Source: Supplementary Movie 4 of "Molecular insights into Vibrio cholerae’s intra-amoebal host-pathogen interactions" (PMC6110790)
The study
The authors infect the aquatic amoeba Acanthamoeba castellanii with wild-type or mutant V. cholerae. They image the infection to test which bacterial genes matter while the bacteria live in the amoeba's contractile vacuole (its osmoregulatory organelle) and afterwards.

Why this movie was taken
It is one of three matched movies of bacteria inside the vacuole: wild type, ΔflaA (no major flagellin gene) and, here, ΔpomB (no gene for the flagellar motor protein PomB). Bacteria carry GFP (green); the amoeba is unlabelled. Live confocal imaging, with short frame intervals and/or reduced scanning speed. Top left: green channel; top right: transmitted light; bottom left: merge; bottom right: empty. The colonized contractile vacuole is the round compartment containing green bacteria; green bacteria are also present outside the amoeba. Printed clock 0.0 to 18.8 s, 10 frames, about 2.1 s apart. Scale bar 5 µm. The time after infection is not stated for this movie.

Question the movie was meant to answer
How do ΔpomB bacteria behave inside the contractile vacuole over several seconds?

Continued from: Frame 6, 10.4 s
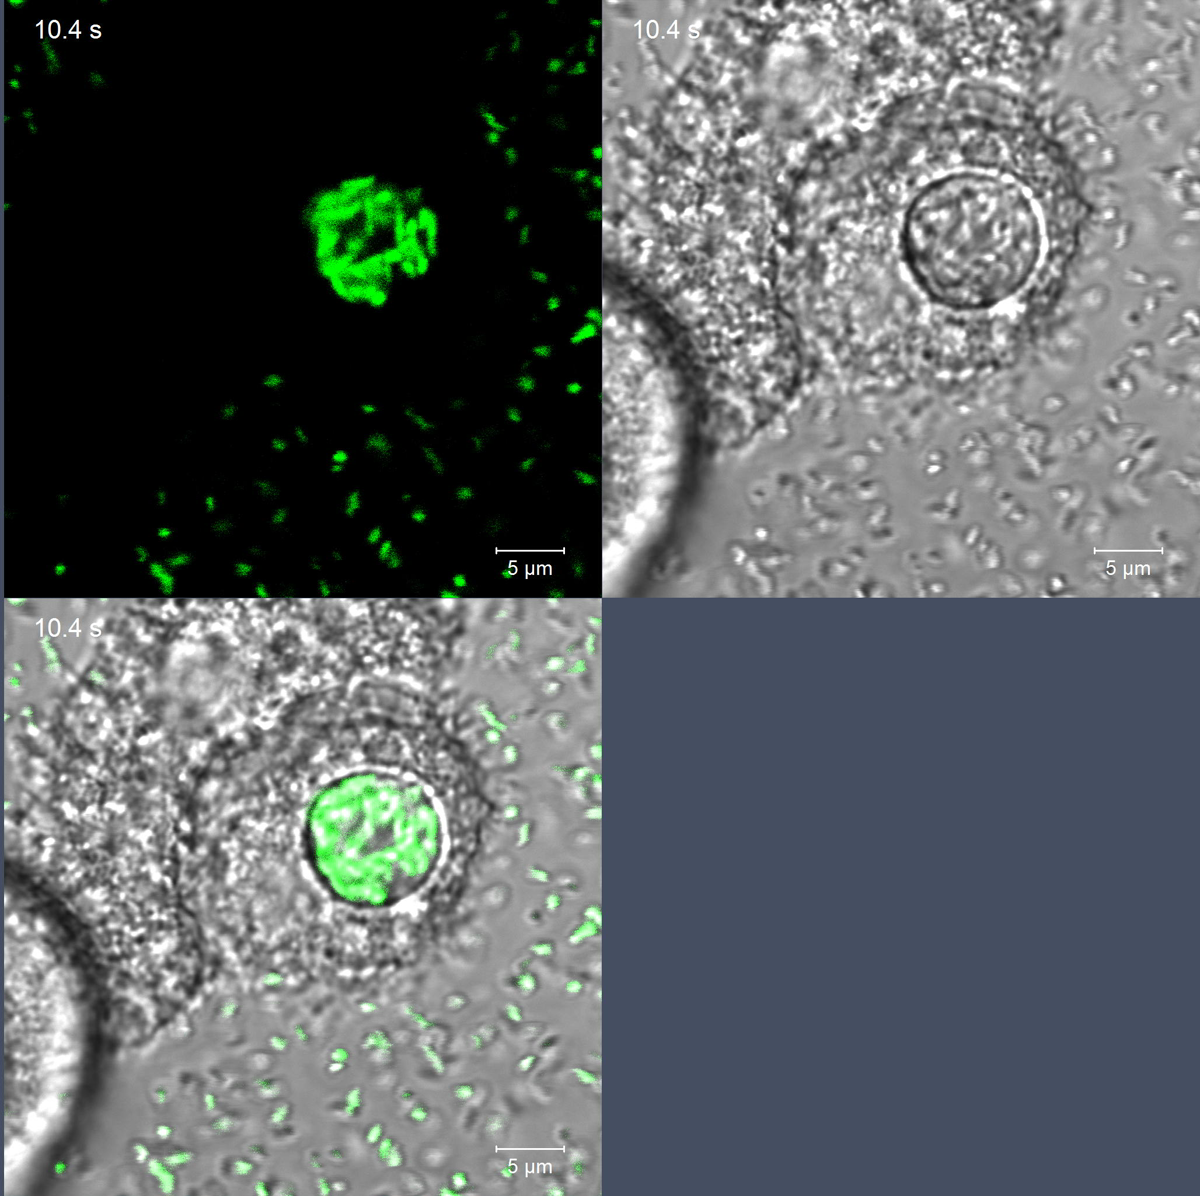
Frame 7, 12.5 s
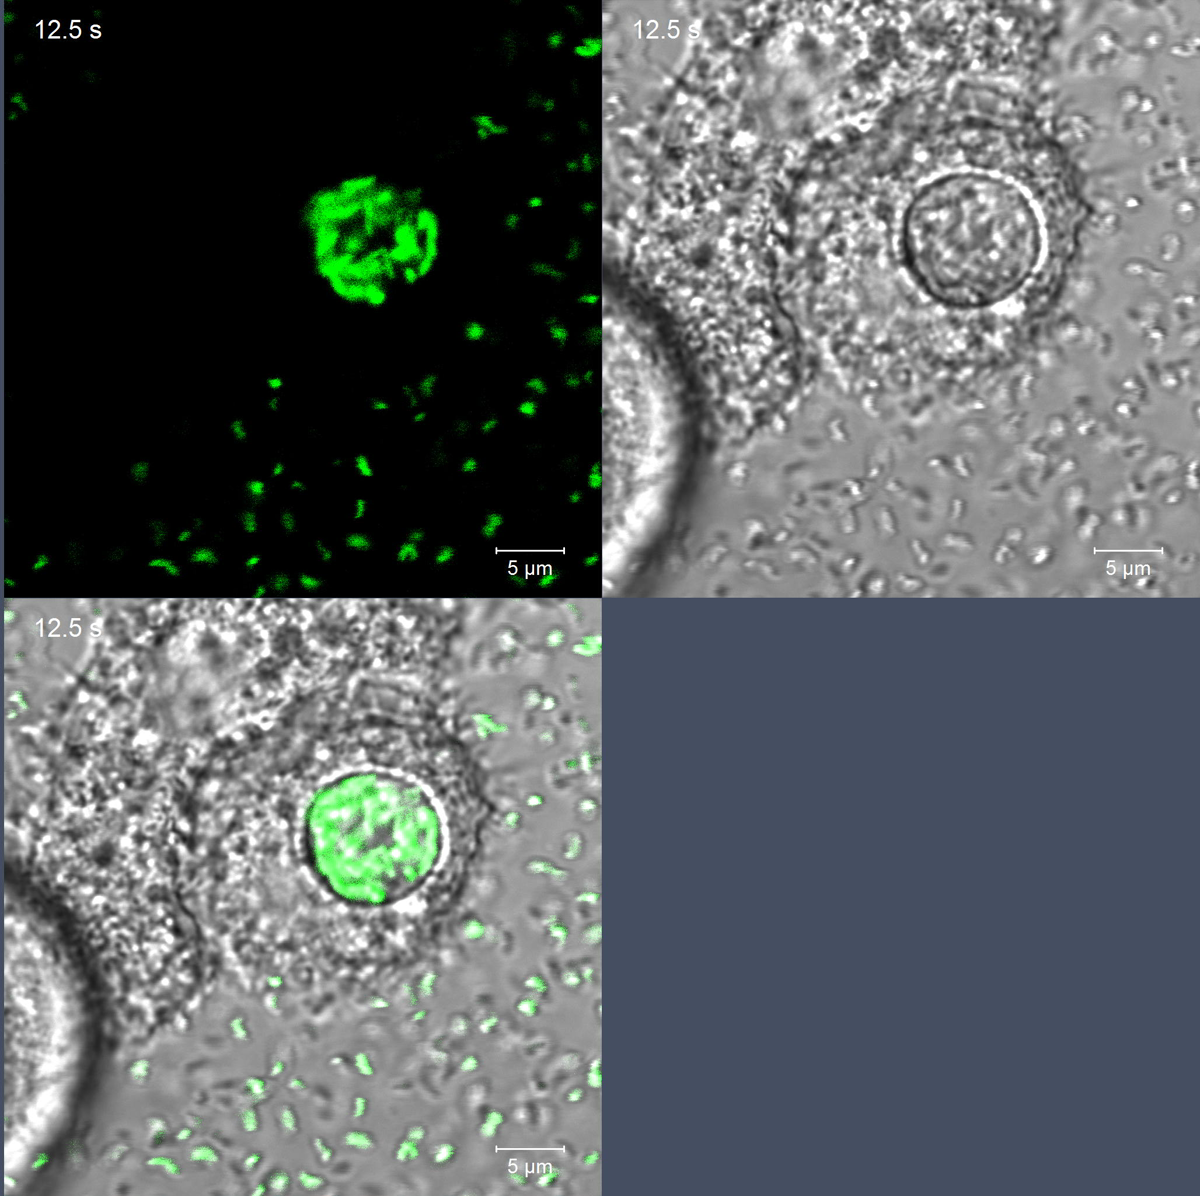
The ΔpomB bacteria facing the amoeba's outer edge change their arrangement again without leaving their places. The two narrow rods just inside the membrane-hugging rod give way to one compact patch, and a small rounded body, probably a rod seen nearly end-on, stands apart at the group's lower end. The outer signal now follows the membrane farther down, as a curved strip about 4–5 µm long that borders the slit along its whole length. That is long for one *V. cholerae* cell, so it is probably two rods end to end or a cell nearing division, with more of its length lying in the section. The same few rods have now shifted several times with no net travel, which fits passive rocking better than propulsion.

The opposite cluster, the band beneath and the GFP-poor middle persist, so loose packing remains local. Outside, most bacteria again cannot be matched, so the same mutant is much freer in open medium. Lack of rotation alone therefore cannot explain the stillness inside; confinement must contribute. The vacuole neither swells nor empties.

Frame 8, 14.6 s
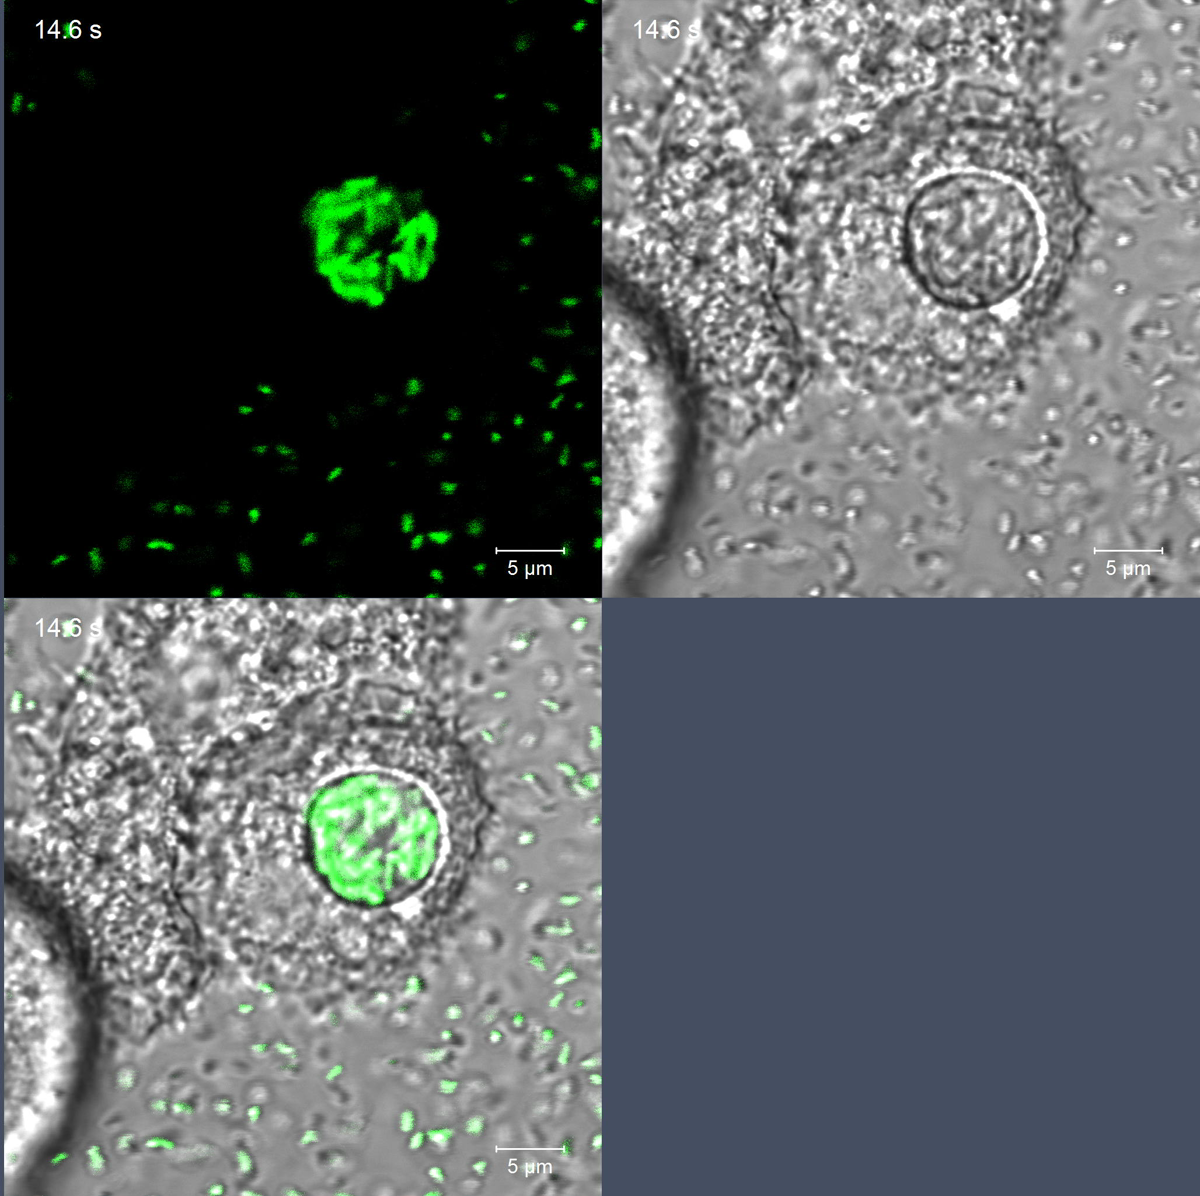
The ΔpomB bacteria facing the amoeba's outer edge draw together into a ring-like arrangement and separate from the band beneath. The inner rods, a compact patch at 12.5 s, now lie as elongated cells beside the membrane-hugging strip, meeting it at both ends around a narrow dark slit. The bridge of rod signal that had joined this group to the band since 6.3 s is broken by a thin dark channel. The group has loosened and closed repeatedly without leaving its place, so its rods are probably rocking and tilting within a small pocket, with no sign of sustained propulsion.

The GFP-poor middle extends a little farther toward this group as the inner rods draw back from it, while the opposite cluster and the band beneath keep their arrangement. Neighbouring rods still do not spread into the space, as motile cells might be expected to do, although it may contain bacteria outside the section.

Outside, most cells again cannot be matched. Host granules rearrange around a vacuole that stays round and about 10 µm wide, so cytoplasmic streaming continues without visibly stirring the bacterial population as a whole.

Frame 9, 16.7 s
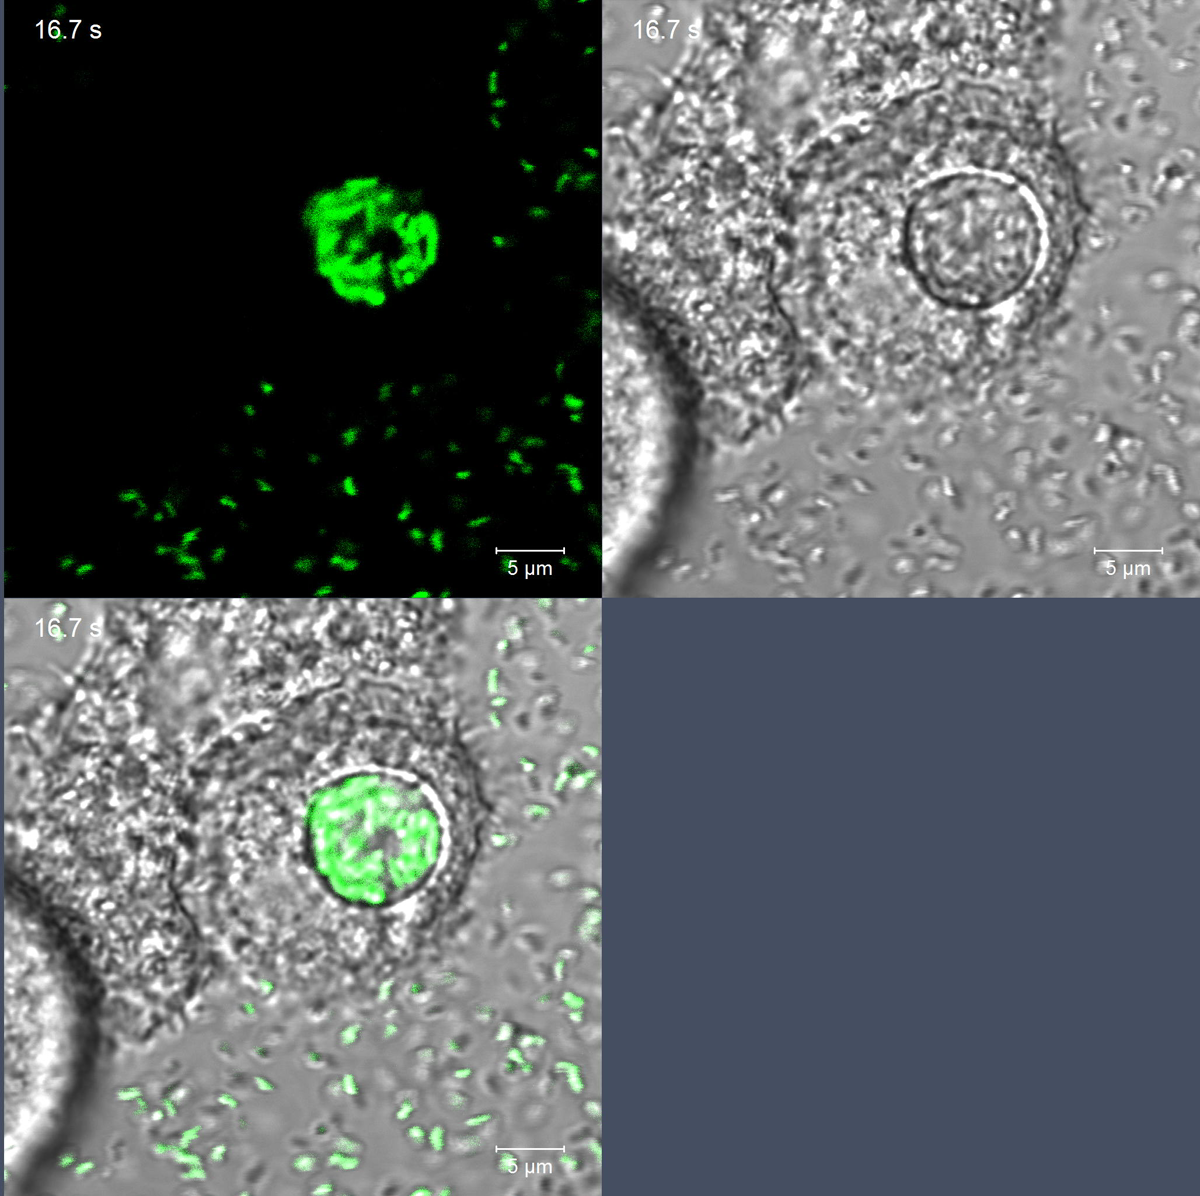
The ΔpomB bacteria facing the amoeba's outer edge loosen along their inner side while their outer rod stays along the vacuole membrane. The narrow slit beside that rod persists, but the inner rods, elongated at 14.6 s, now appear as shorter pieces, with a small round spot at the lower end that is probably a rod seen nearly end-on. Tilting through the optical section would explain this without any rod travelling far.

The GFP-poor middle becomes darker and better defined, about 2 µm across, as the signal on this side draws back from it. The opposite cluster and the band beneath keep their places and still do not spread into it, so rearrangement remains confined to the same loose pocket after nearly 17 s.

Outside, most cells again cannot be matched. Several rods now lie close together below the amoeba, but one frame cannot distinguish aggregation from chance encounters. The vacuole neither swells nor empties.

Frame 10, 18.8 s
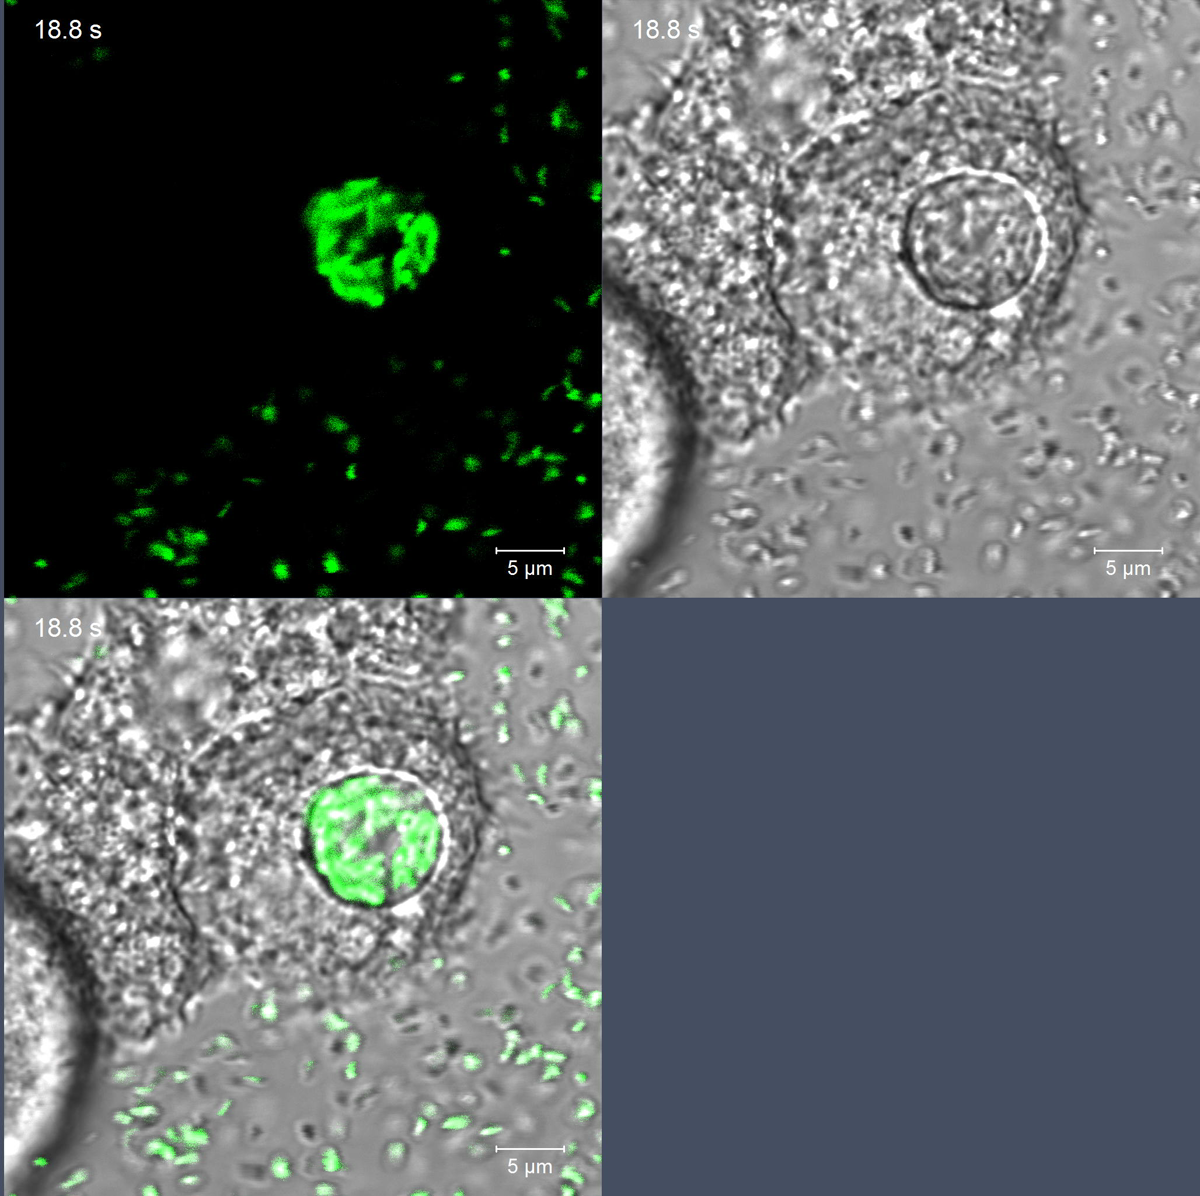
The vacuolar ΔpomB bacteria end the sequence with most of the population where it began, and with no sustained swimming over nearly 19 s. The opposite cluster and the lower band keep their places. The loose group also stays in its place along the membrane, but its rods are not back in their first arrangement: in this last step the inner rods look elongated again and border the narrow slit beside the membrane-hugging rod, while small pieces persist at the lower end, consistent with more tilting in place. The GFP-poor middle remains unfilled.

This supports lost flagellar propulsion plus local confinement, but cannot separate packing from adhesion or a viscous lumen. Sampling about every 2 s could also miss brief movements, so the matched wild-type and ΔflaA movies are needed to assign the motor's contribution.

Outside, most bacteria again change position, but the close group below the amoeba persists with altered internal arrangement. A chance encounter is now less likely, and loose aggregation or surface contact more plausible. The vacuole stays about 10 µm wide, with no sign of discharge or bacterial escape.

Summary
The contractile vacuole of *Acanthamoeba* normally collects water and expels it. Here it houses a crowded population of GFP-bearing ΔpomB *V. cholerae*. A *V. cholerae* mutant in the partner stator gene pomA is non-motile [PMC10654082], so loss of PomB should likewise leave a flagellum that cannot rotate, and these bacteria should move only passively.

Most vacuolar rods kept their places and neighbours throughout. A loose group facing the amoeba's outer edge shifted slightly by 2.1 s, loosened at 4.2 s and rearranged most at 6.3 s, by about a cell length or less, when rod signal bridged it to the lower band. It kept changing in place, with its slit opening at the lower end at 10.4 s and its inner rods compact at 12.5 s. It closed into a ring and parted from the band at 14.6 s, and was rearranged again at 16.7 and 18.8 s, probably through rocking and tilting. A GFP-poor middle, already present as a channel at the start, persisted and was largest at the end.

Bacteria outside changed position in nearly every interval, least between 6.3 and 8.3 s. Host granules kept rearranging, while the vacuole stayed round and about 10 µm wide, without visible discharge or bacterial escape.

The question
Vacuolar ΔpomB bacteria stay nearly in place for 18.8 s, making small local shifts without visible sustained swimming. The movie answers this descriptive question clearly at its sampling rate: the opposite cluster remains recognizable in every frame, while the loose group never settles.

The matched movies support a role for the motor. From one frame to the next, the GFP pattern in the vacuole correlates at only 0.30–0.61 for wild type, whose bacteria smear into serrated outlines and long streaks as they move during the scan. It correlates at 0.79–0.91 here and about 0.99 for ΔflaA, which builds no flagellum [PMC12607845]. Comparable streaks are absent here, inside and outside the amoeba, so fast swimming is unlikely to have been missed, although slower brief movements could be. Missing rotation is not the whole explanation: the freer mutants outside show that confinement, through packing, adhesion or a viscous lumen, probably contributes. Each strain is represented by one vacuole.

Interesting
1. The vacuole neither swells nor empties measurably. In *Acanthamoeba* infected with *Bordetella*, the vacuole can expel its bacteria with its contents [PMC10100856]. Infection here may have slowed pumping or discharge, but confidence is low because 19 s may cover only part of a normal cycle. Minutes-long imaging of infected and uninfected amoebae under different osmolarities would test this.

2. Some rods keep their neighbours while one pocket rearranges, and the ΔflaA vacuole shows no such pocket. The restraint here is therefore uneven (fairly sure), perhaps from packing or from adhesion to the membrane or a matrix (a guess); the difference between the mutants may only reflect how full each vacuole is. Fast three-dimensional tracking in many vacuoles, inert beads in the lumen, and adhesin or matrix mutants could separate these causes.

3. Vacuolar rods look brighter than most bacteria outside, and transmitted light shows texture within the GFP-poor vacuole regions. Vacuolar cells may express more GFP or lie more stably in focus, and the poor regions may hold dim or out-of-focus bacteria (uncertain). Z-stacks, a constitutive second reporter and a DNA or viability stain would distinguish these.

